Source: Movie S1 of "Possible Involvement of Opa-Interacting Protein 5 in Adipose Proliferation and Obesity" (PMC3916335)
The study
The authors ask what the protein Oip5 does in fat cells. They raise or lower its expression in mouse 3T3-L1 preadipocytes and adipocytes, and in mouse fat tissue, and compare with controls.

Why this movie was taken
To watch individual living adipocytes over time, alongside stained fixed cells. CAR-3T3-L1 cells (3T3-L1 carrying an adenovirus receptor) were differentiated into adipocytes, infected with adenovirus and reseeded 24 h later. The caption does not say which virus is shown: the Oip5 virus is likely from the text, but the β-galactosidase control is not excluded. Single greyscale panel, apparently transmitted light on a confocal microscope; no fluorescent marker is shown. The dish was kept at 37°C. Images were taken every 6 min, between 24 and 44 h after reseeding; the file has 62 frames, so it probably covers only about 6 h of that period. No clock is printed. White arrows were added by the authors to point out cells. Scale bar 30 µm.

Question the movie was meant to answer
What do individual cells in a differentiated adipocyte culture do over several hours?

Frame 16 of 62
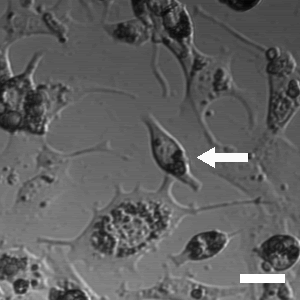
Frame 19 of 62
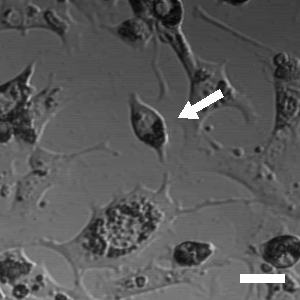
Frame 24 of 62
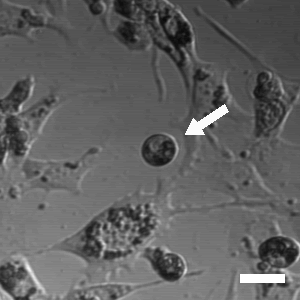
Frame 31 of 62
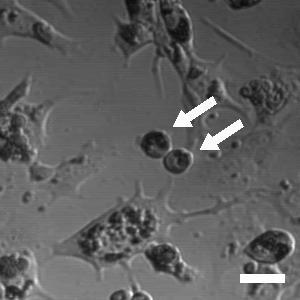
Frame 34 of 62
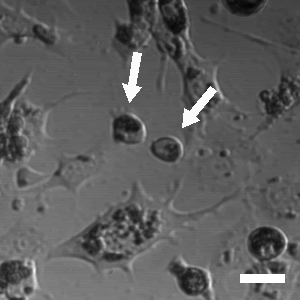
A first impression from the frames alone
A polarised, inclusion-loaded cell rounds and divides completely. The frames show a motile teardrop cell withdraw both processes, become a smooth sphere by frame 21, indent deeply by frame 25 and become two rounded bodies by frame 27. Both bodies are still moving hours later. Mature adipocytes are classically regarded as post-mitotic, although droplet-containing 3T3-L1 cells have been filmed dividing before. It is therefore not unprecedented, but it directly answers the movie's question. Full differentiation, lipid identity and any Oip5 effect are not shown.

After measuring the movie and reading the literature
A droplet-filled fat-lineage cell divides in two
One cell carrying dark droplets in a fat-cell culture rounds up and splits into two moving cells, which the paper's authors already mark with arrows and which others have filmed before.

What could not be tested comes first: no DNA, lipid or adipocyte marker is shown, and the virus is not named. Mature identity and any effect of Oip5 are therefore outside what this movie can show.

What is seen is one event, 1 of 1 arrowed cell in Movie S1. The cell is followed from the first frame as a small motile spindle with a cluster of dark inclusions at one end. It draws in its processes at frames 19-21, is a sphere about 23.5 um across to frame 24, is furrowed at 25 and is two bodies at 26, one frame earlier than stated. Summed volume just after the split (6,554-7,115 um3, frames 26-29) matches the sphere (6,713-7,091). This weakens later: the sum reaches 9,190 by frame 32 as the bodies spread, and at a looser threshold frame 29 is already 18% above frame 21. Both bodies crawl apart. No frames repeat and drift is small.

Ordinary mitosis is the best reading, inferred from shape and timing. A droplet-poor neighbour rounds by frame 25 and is paired at 30. Rounding alone is not proof, since the daughters round repeatedly without splitting.

The cell is small, mobile and lightly loaded beside the broad adipocyte, so a partly differentiated cell is more likely than a mature one, as a judgement and not a measurement. EdU-positive nuclei also occur with the beta-gal virus.

The sequence repeats in 0 of 1 other movies. In Movie S2 the arrowed cell, with much larger droplets, parts into two bodies with a beaded tether and no whole-cell rounding first. Whether that is mitosis is unknown.

The source paper reports the event itself: its text claims division of adipocytes in both movies and the arrows mark it. The nearest other paper opened filmed droplet-containing 3T3-L1 cells dividing without this virus. Figures 2-6 and Fig S3 do not plot the division.

What remains is the unequal sharing of dark area, 140 v 25 um2 at frame 26 and 116 v 47 at 41. Against it, the share is near equal at frame 25 (59 v 44), the total is not conserved, and the ratio at frame 29 runs from 13 to 1.5 with threshold. One division in one focal plane cannot separate this from chance. The finding is the authors' own point and scores low.

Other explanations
(1) About identity, compatible with the best reading: a partly differentiated cell with some droplets divides. For: small, motile, spindle-shaped, few droplets beside the broad adipocyte. Against: none measured, no marker. About 0.6. 
(2) Two overlapping cells separate. Against: one cell from frame 1, no arrival, one smooth sphere at 21-24, volume match at 25-27. For: no nuclear marker. About 0.03. 
(3) Apoptotic fragmentation. Against: two similar-sized bodies that crawl for hours; a neighbour that blebs repeatedly without splitting looks different. About 0.02. 
(4) A non-adipocyte cell with ingested material divides. Not excluded without markers; unlikely in a 3T3-L1 line. About 0.05. 
(5) Splicing or imaging artefact. Against: no repeated frames, small drift. About 0.01.

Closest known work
PMC3916335 (source, opened): the same event, reported and arrowed. Nearest other paper opened: PMC5407891, phase-contrast films of differentiated 3T3-L1 cells containing lipid droplets dividing into two, plus binucleate adipocytes; same kind of event, no Oip5 virus, and no droplet-share measurement in the text read. Left as new after these two: only the unequal dark area in one division, which is weak (see the measurements against it). Not opened: a 2007 paper by Nagayama et al. on lipid droplets during adipocyte division, recalled from memory and not found by search; it may cover droplet sharing. PMC2535564 (search abstract only): bead cargo in dividing macrophage-like cells is shared as chance predicts.

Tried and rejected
A first automatic tracker lost the cell and was replaced by seeded segmentation checked by eye. Late smaller-daughter contours captured a neighbour and were dropped. Threshold test of volume and dark area run on request: volume match survives for frames 25-27, weakens later; unequal droplet share keeps its direction from frame 26 at four thresholds but not its size. Movie S2 tried as a repeat and not accepted. Overlap, fragmentation and splicing judged unlikely.

